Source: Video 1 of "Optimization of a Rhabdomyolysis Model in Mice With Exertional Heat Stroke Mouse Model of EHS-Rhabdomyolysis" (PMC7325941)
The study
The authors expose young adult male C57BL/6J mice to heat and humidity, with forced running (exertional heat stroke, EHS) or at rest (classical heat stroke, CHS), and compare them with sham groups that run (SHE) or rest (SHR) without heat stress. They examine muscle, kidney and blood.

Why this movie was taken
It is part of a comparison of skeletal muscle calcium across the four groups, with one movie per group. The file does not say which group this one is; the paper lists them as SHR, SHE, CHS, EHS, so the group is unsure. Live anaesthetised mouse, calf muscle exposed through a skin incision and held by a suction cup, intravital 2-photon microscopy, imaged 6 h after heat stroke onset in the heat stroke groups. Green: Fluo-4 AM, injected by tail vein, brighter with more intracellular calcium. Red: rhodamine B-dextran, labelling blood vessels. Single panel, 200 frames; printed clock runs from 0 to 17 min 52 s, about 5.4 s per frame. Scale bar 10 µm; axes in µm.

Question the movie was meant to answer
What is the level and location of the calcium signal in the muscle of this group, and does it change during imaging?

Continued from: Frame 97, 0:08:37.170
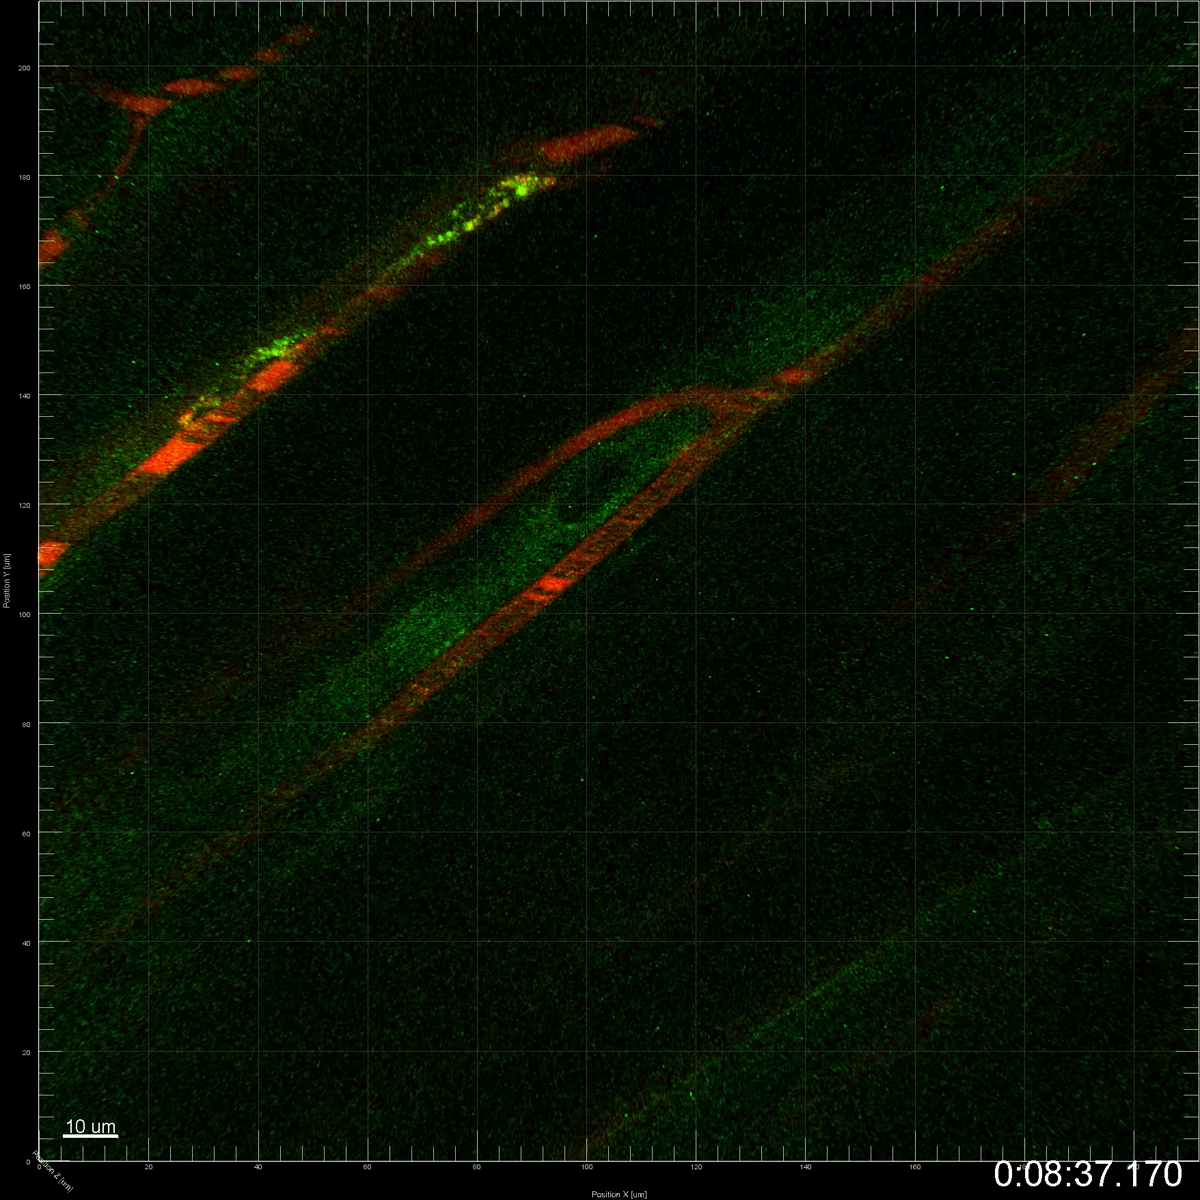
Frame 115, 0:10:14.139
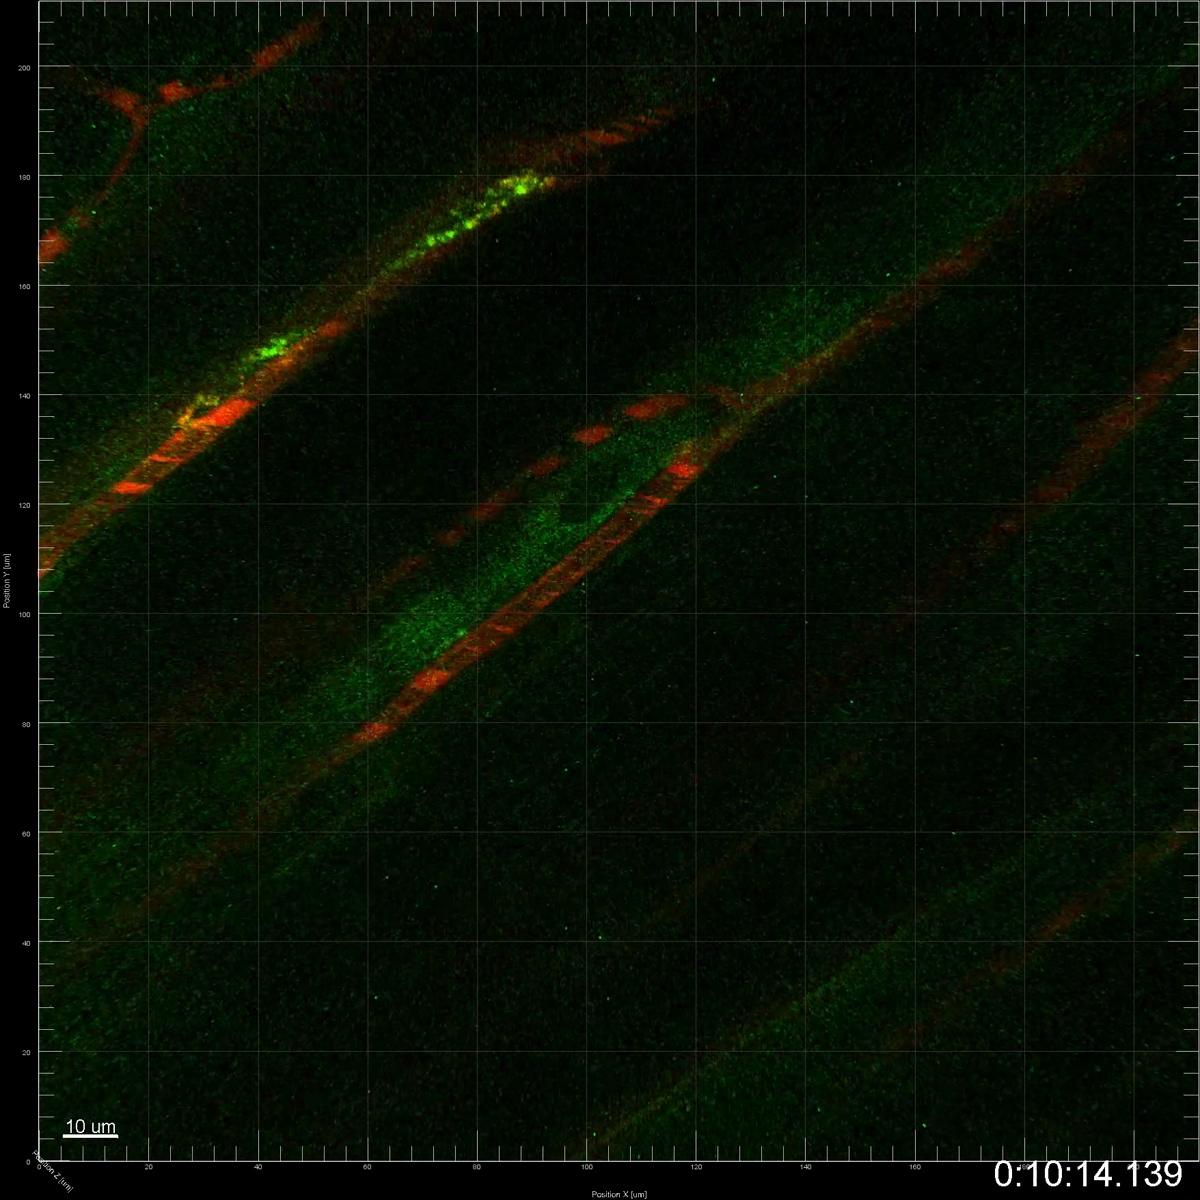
Red cells return to the fork's upper arm. After mostly unbroken plasma, with interruptions from 9:09 to 9:20, one gap sits partway along the arm at 9:57. By 10:14 several gaps divide more than 50 µm of dextran into short, fairly regular segments, probably red cells in single file. Its plasma-only state was therefore another temporary imbalance at the fork, not a lasting loss of red-cell entry. The lower arm still carries dense, slanted bands between passing plasma plugs, so it probably remains the main red-cell route.

The branched capillary's main limb fills with plasma around 9:25, then becomes segmented again, while the edge vessel's outer segment stays fixed, supporting a renewed stall.

Two capillaries beyond the fork's lower arm become clearer together, which fits a small focal shift better than new perfusion. Much of the Fluo-4 haze between the arms is now about 20–25% brighter than at the start and looks crisper, while the darkest fibres have not brightened. The same focal shift could produce this; a slow local calcium rise remains possible. There is no wave or contraction.

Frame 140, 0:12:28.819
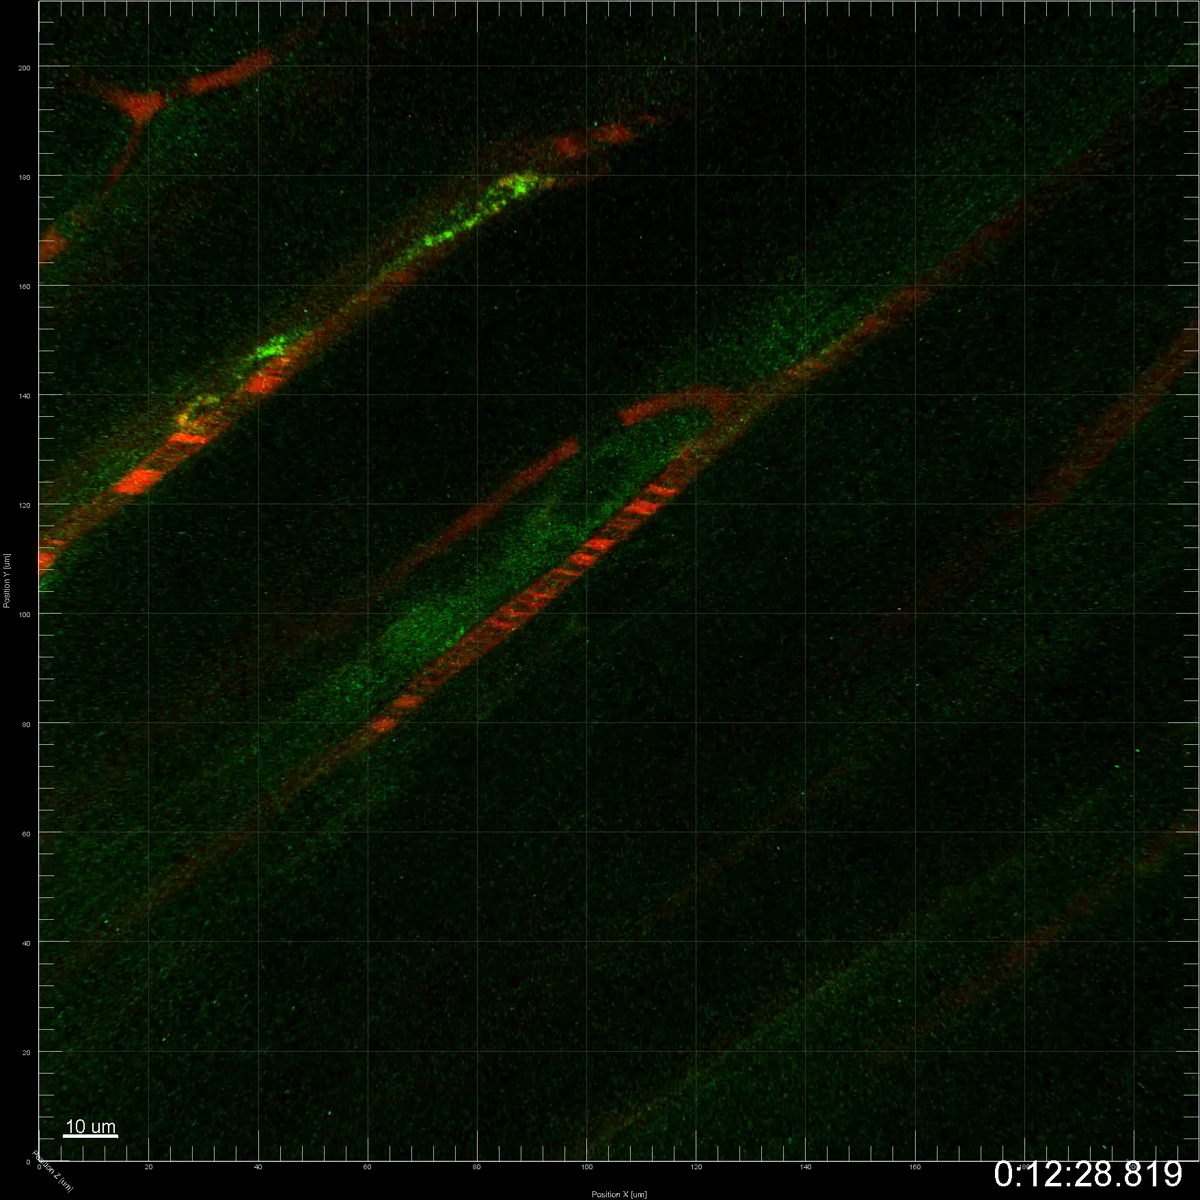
The fibres show no abrupt calcium change past twelve minutes. Fluo-4 stays in the same strips without a wave or visible contraction, but part of the haze between the arms has kept brightening slowly, to about 20–30% above the start. The rise is gradual while neighbouring capillaries stop and start, so local red-cell supply is unlikely to drive it; focal drift or slow calcium gain could.

The fork's upper arm clears the series of gaps by 10:35, carries mostly plasma, then receives a few separate gaps by 11:18. From 11:45, one gap about 10 µm long sits roughly 30 µm along the arm, shifting only about 3 µm away and partly back over 43 s. If it is the same cell or clump, flow has probably fallen to another near-standstill, though sparse scans could hide excursions. The lower arm meanwhile goes from fine dense bands to broader alternating bands of plasma and cells, so it still carries most red cells.

The branched capillary's junction and a plasma segment beside it look much alike in the last few scans examined, suggesting slow flow there too. The edge vessel's outer segment stays fixed, supporting its renewed stall.

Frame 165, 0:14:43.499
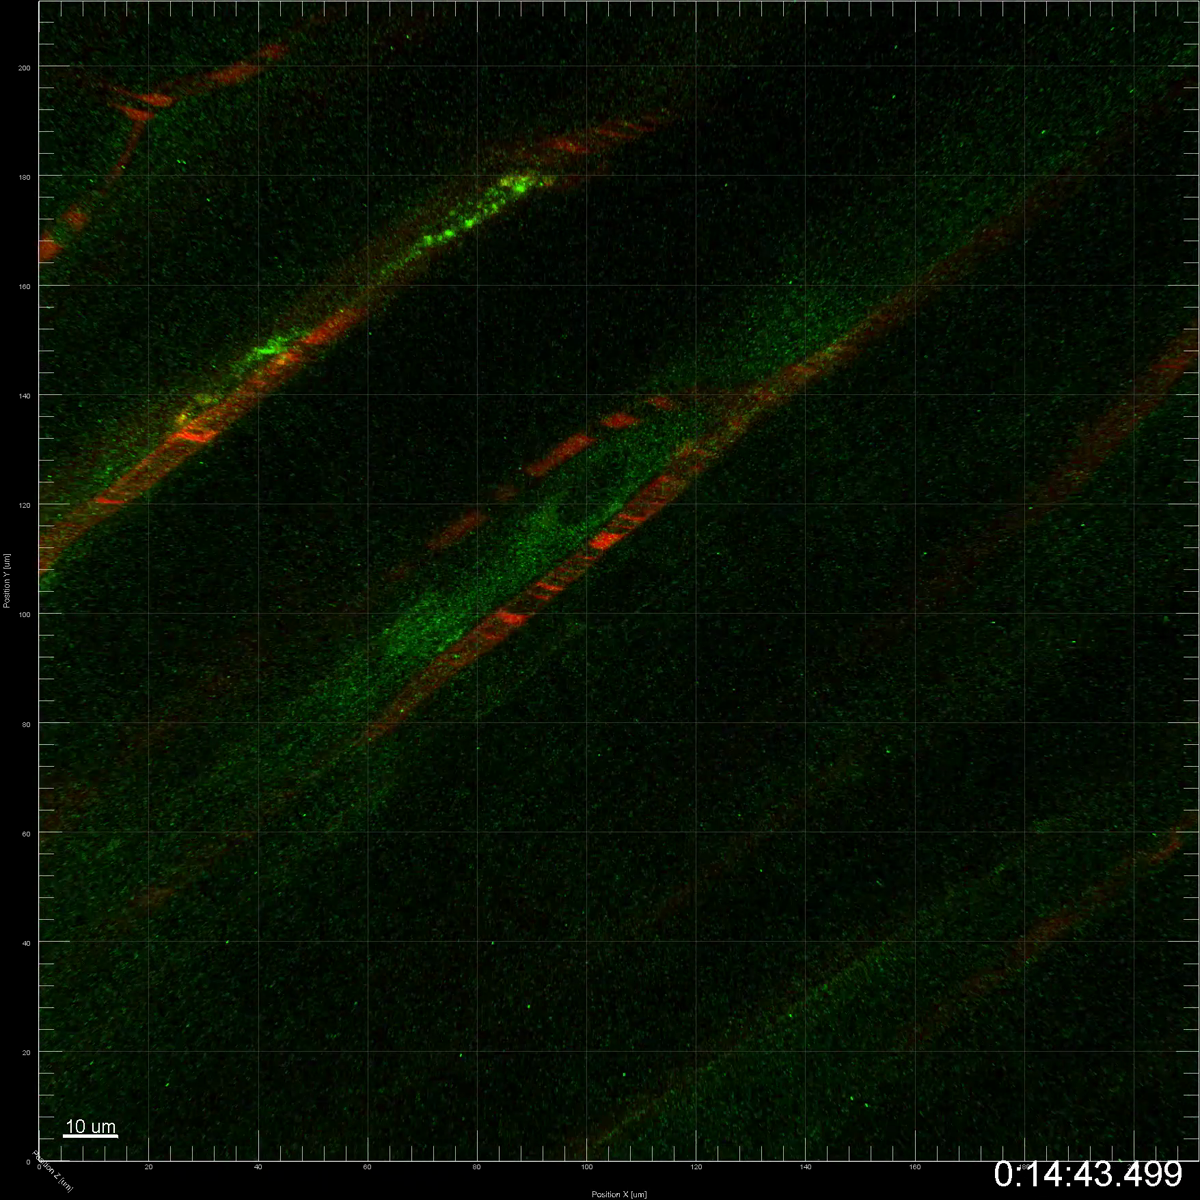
The fork's upper arm ends a near-standstill that lasted more than two minutes. Its single gap shifts about 7 µm away from the fork by 12:50, then creeps back and barely moves until about 14:11. By 14:22 further breaks appear, and now several gaps divide the dextran, while the stretch beside the fork is dim. Red cells are probably entering in another series, so this branch still switches between pausing and filling, as it has throughout.

The branched capillary slows again around 13:28–13:44, when a plasma column reaches from the junction along the main limb and the thin side branch dims, as in its earlier pauses. By 13:55 slanted bands are back in the limb and the side branch is outlined again. As this flow returns, the edge vessel's gap shifts about 2 µm outward and a second small plasma segment lies inward of the persistent outer one, so its renewed stall is incomplete, although a focal shift could contribute.

The fibres make no abrupt calcium response to either change. Fluo-4 keeps its strips and the fixed dark patch, but parts of the haze between the arms are now about 30–40% brighter than at the start, a slow gain that focus could explain. The perivascular granules have lost over three-quarters of their dextran-channel signal, but only about a quarter in the Fluo-4 channel.

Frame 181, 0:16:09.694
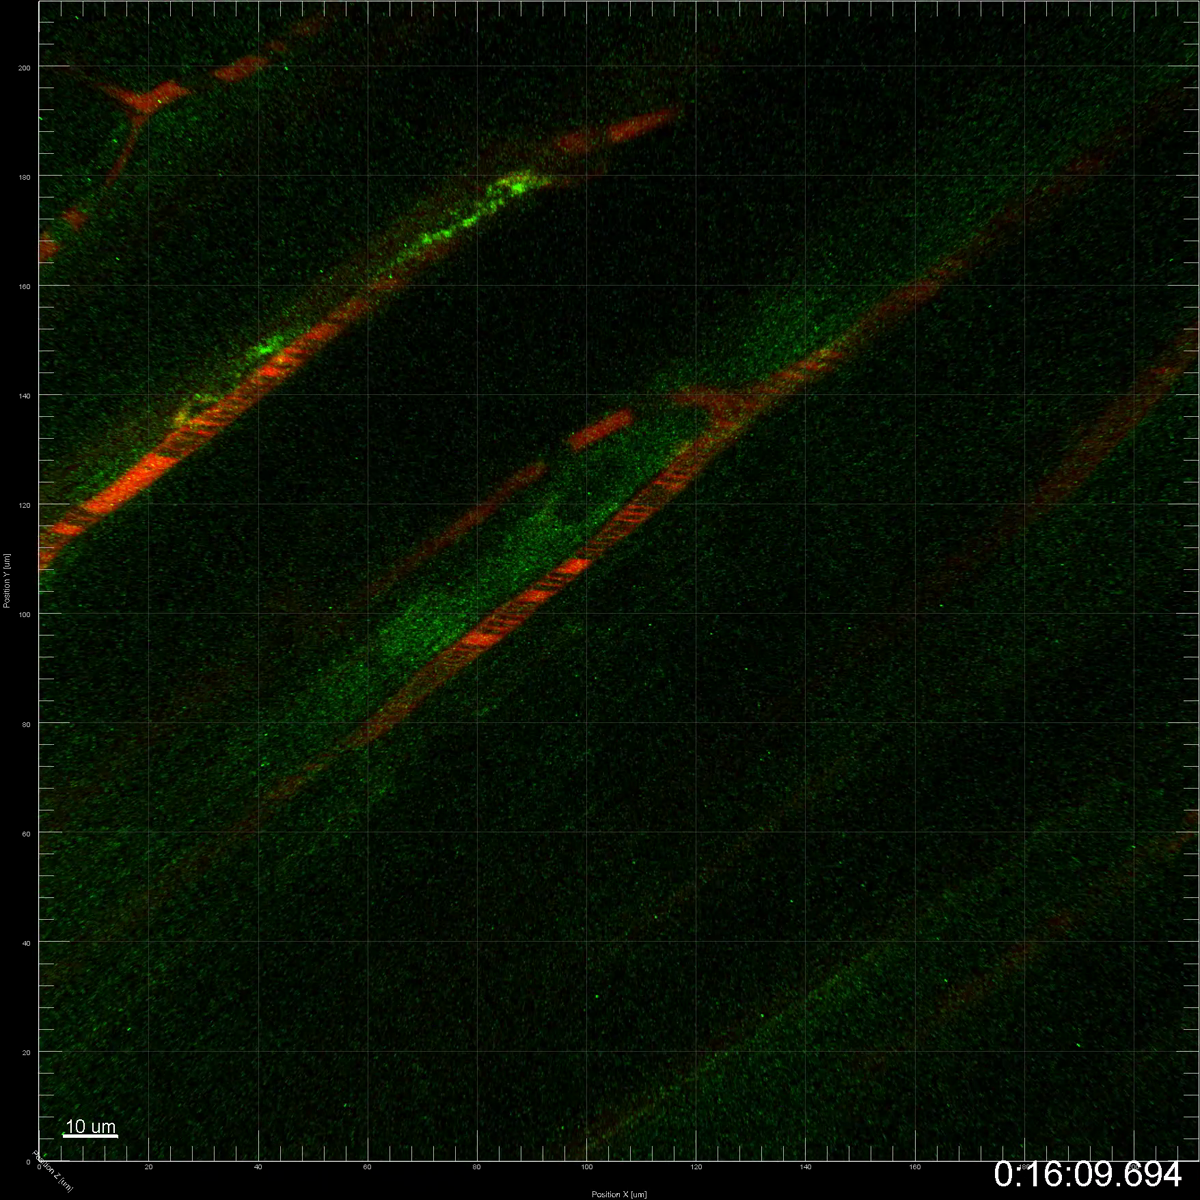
The fork's upper arm slips back into near-standstill, this time probably with two cells or clumps in it. Red cells are still arriving in series at 14:59. By 15:10 a plasma column extends from the fork, and by 15:26 only two clear gaps remain, enclosing a plasma segment about 10 µm long. That segment then stays within a few micrometres for 43 s. Both gaps holding their spacing fits one nearly stationary column of blood. The lower arm keeps exchanging fine slanted bands for plasma plugs, so the main route remains perfused.

The branched capillary's junction refills with plasma by 15:53, and dextran still outlines its side branch. The edge vessel's two segments have not moved by more than about a micrometre, so its blood has probably settled again, as it did after the earlier shift.

The fibres still show no abrupt calcium response past sixteen minutes: Fluo-4 keeps to the same strips, and neither pausing nor refilling capillaries bring a jump, wave or visible contraction. The slow brightening of part of the haze between the arms continues, to roughly 30–40% above its starting level.

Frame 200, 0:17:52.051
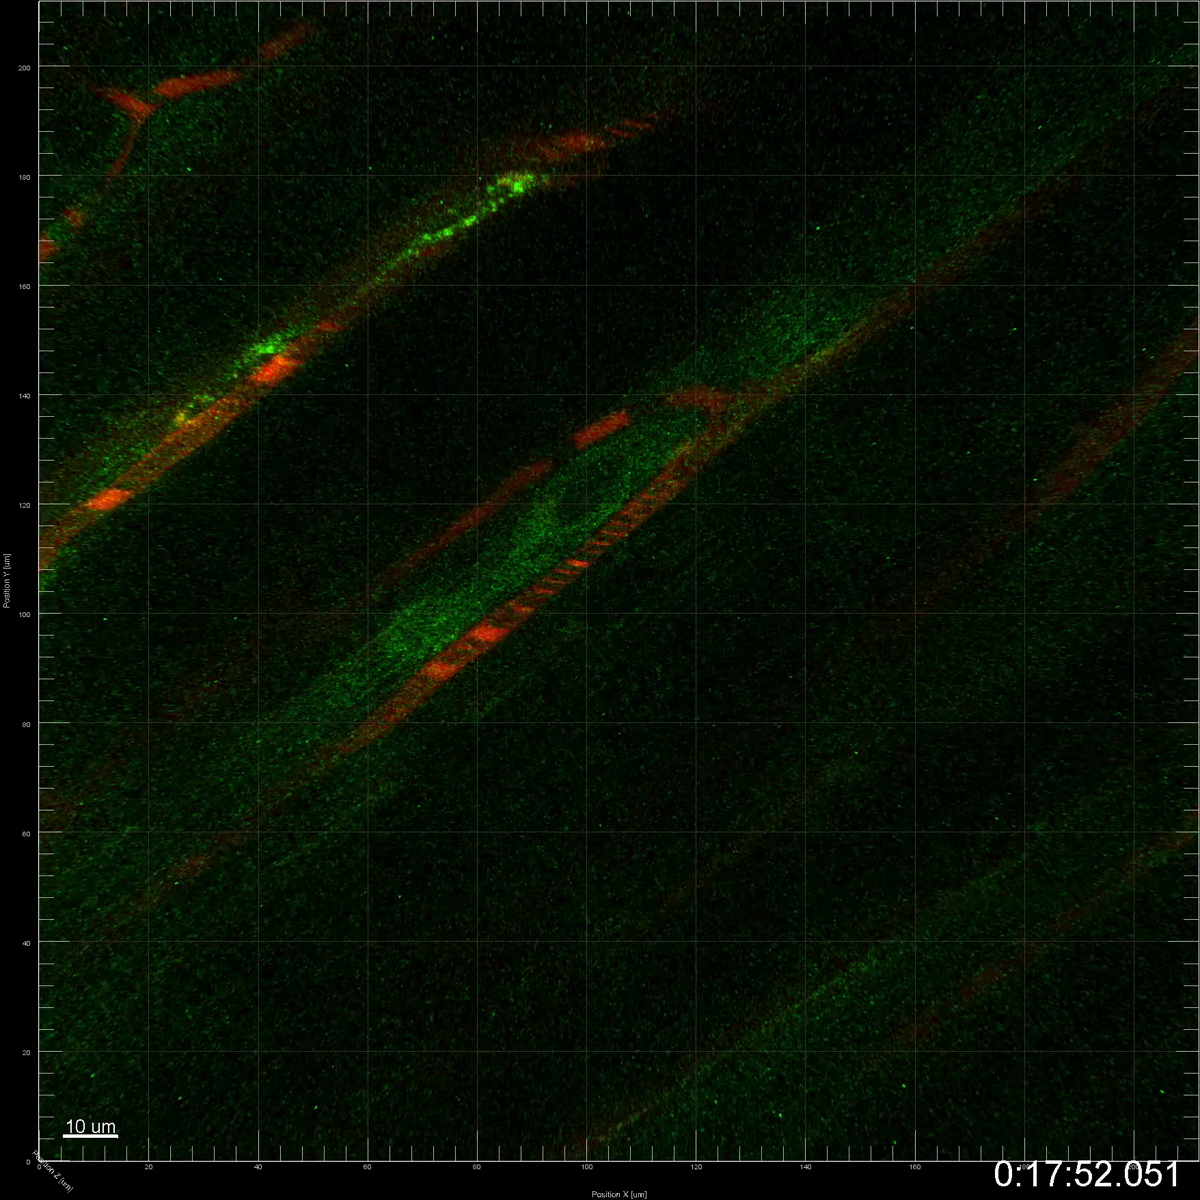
The fibres end the movie without a wave, abrupt release or contraction, but not quite as they began. Much of the Fluo-4 haze between the fork's arms is roughly 30–45% brighter than at the start, after a slow and nearly continuous gain, and the strip beside the stem has gained under a fifth. The darkest fibres have changed by less than a tenth. The haze also looks crisper, so focal drift may account for it; a slow, local calcium rise cannot be excluded. The fibre signal still lies well below the granules' signal, so there is no sign of tissue-wide overload. A sham group would fit, though this movie alone cannot identify it.

The fork's upper arm stays nearly still: the two gaps and the plasma segment between them shift by no more than a few micrometres, extending this pause to more than two and a half minutes. Red cells keep passing through the lower arm and granule-lined capillary, where bands and plasma plugs rearrange. The branched capillary slows for about half a minute around 16:40, its side branch dimming as it does, then flows again; the edge vessel's two segments barely move. Flow is therefore patchy, yet the fibres show no abrupt calcium response to it.

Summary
Resting muscle fibres keep cytosolic calcium low by balancing SERCA uptake against release from the sarcoplasmic reticulum, while capillaries alongside bring oxygen. From 0:00 to 17:52, Fluo-4 stayed low in the fibres, without a visible wave, abrupt rise or contraction. Part of the haze between the fork's arms nevertheless brightened slowly, by roughly 30–45%, and the strip beside the stem by under a fifth, while the darkest fibres changed by less than a tenth. The tissue also drifted by 1–2.5 µm and deeper capillaries came into view, so a focal shift is likely, but a slow local rise is possible.

Blood supply varied much more. Red cells, probably seen as gaps in the plasma dextran, kept passing through the fork's lower arm. The upper arm alternated between red-cell series (about 4:02, 10:14 and 14:43), mainly plasma (8:37) and near-standstills (about 11:40–14:11 and 15:15–17:52). The edge vessel's blood was nearly stagnant but not blocked: it slid outward by about 3–4 µm from 4:29 to 4:56, crept back inward by 7:10, and shifted slightly again near 13:55. These flow changes brought no abrupt calcium response.

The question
The movie answers partly. Fibre Fluo-4 is low and diffuse, strongest in a strip between the fork's arms and another beside its stem. When scans are averaged, the stem strip shows cross-striations about 2.9 µm apart, so at least that signal lies within a fibre. The brightest signal lies in perivascular granules, which need not report calcium. The level changes only slowly and locally (compare 0:00, 4:34, 8:37, 12:28 and 17:52). Brief transients between scans would be missed, and uneven dye loading and the lack of calibration prevent a firm calcium level.

The paper's other movies give context. Video 2 looks similar, with faint fibres and banded, flowing capillaries. In Video 3 the fibres are also faint, but most vessels hold nearly static plasma and clumps. In Video 4 one fibre is brightly striated and breaks into broad bright and dark bands within nine minutes. This movie therefore lies at the quiet, perfused end, which suits a sham animal. If the files follow the paper's order it is the resting sham, but that is a guess.

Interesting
1. The granules lose over three-quarters of their dextran-channel signal but only about a quarter of their Fluo-4-channel signal (0:00 to 17:52), while plasma passing in the same capillary dims far less. A lone granule near the lower arm loses most of its dextran-channel signal by about 4:20, yet persists as a row of spots in the other channel. Bleaching of trapped dye or autofluorescence, not replaced as plasma is, is the likeliest cause. Macrophages that capture blood-borne molecules are known beside vessels in mouse skin (PMC4961461). Test with undyed muscle, varied laser exposure and macrophage labels.

2. Local flow stalls and restarts while the lower arm flows. In the upper arm, gaps repeatedly appear near the fork and move away, with only small setbacks, which fits slow one-way delivery better than rocking. The branched capillary's thin side branch dims four times (about 4:08–4:51, 6:17–7:32, 13:28–13:44 and 16:26–16:53), mostly as its main limb nearly stops. I am fairly confident of the intermittency, less of its cause. Fast line scans, labelled red cells and leukocytes, and altered suction would separate normal flow from leukocyte plugging or compression.

3. A dark oval about 10 µm long persists in the haze between the arms, with a bright rim and small granules along one edge. It is probably a nucleus; whether of the fibre or of a cell beside it is unclear. The slow brightening is strongest in the strip next to it. Nuclear and membrane labels with a repeated z-stack would test both the identity and the focal explanation.

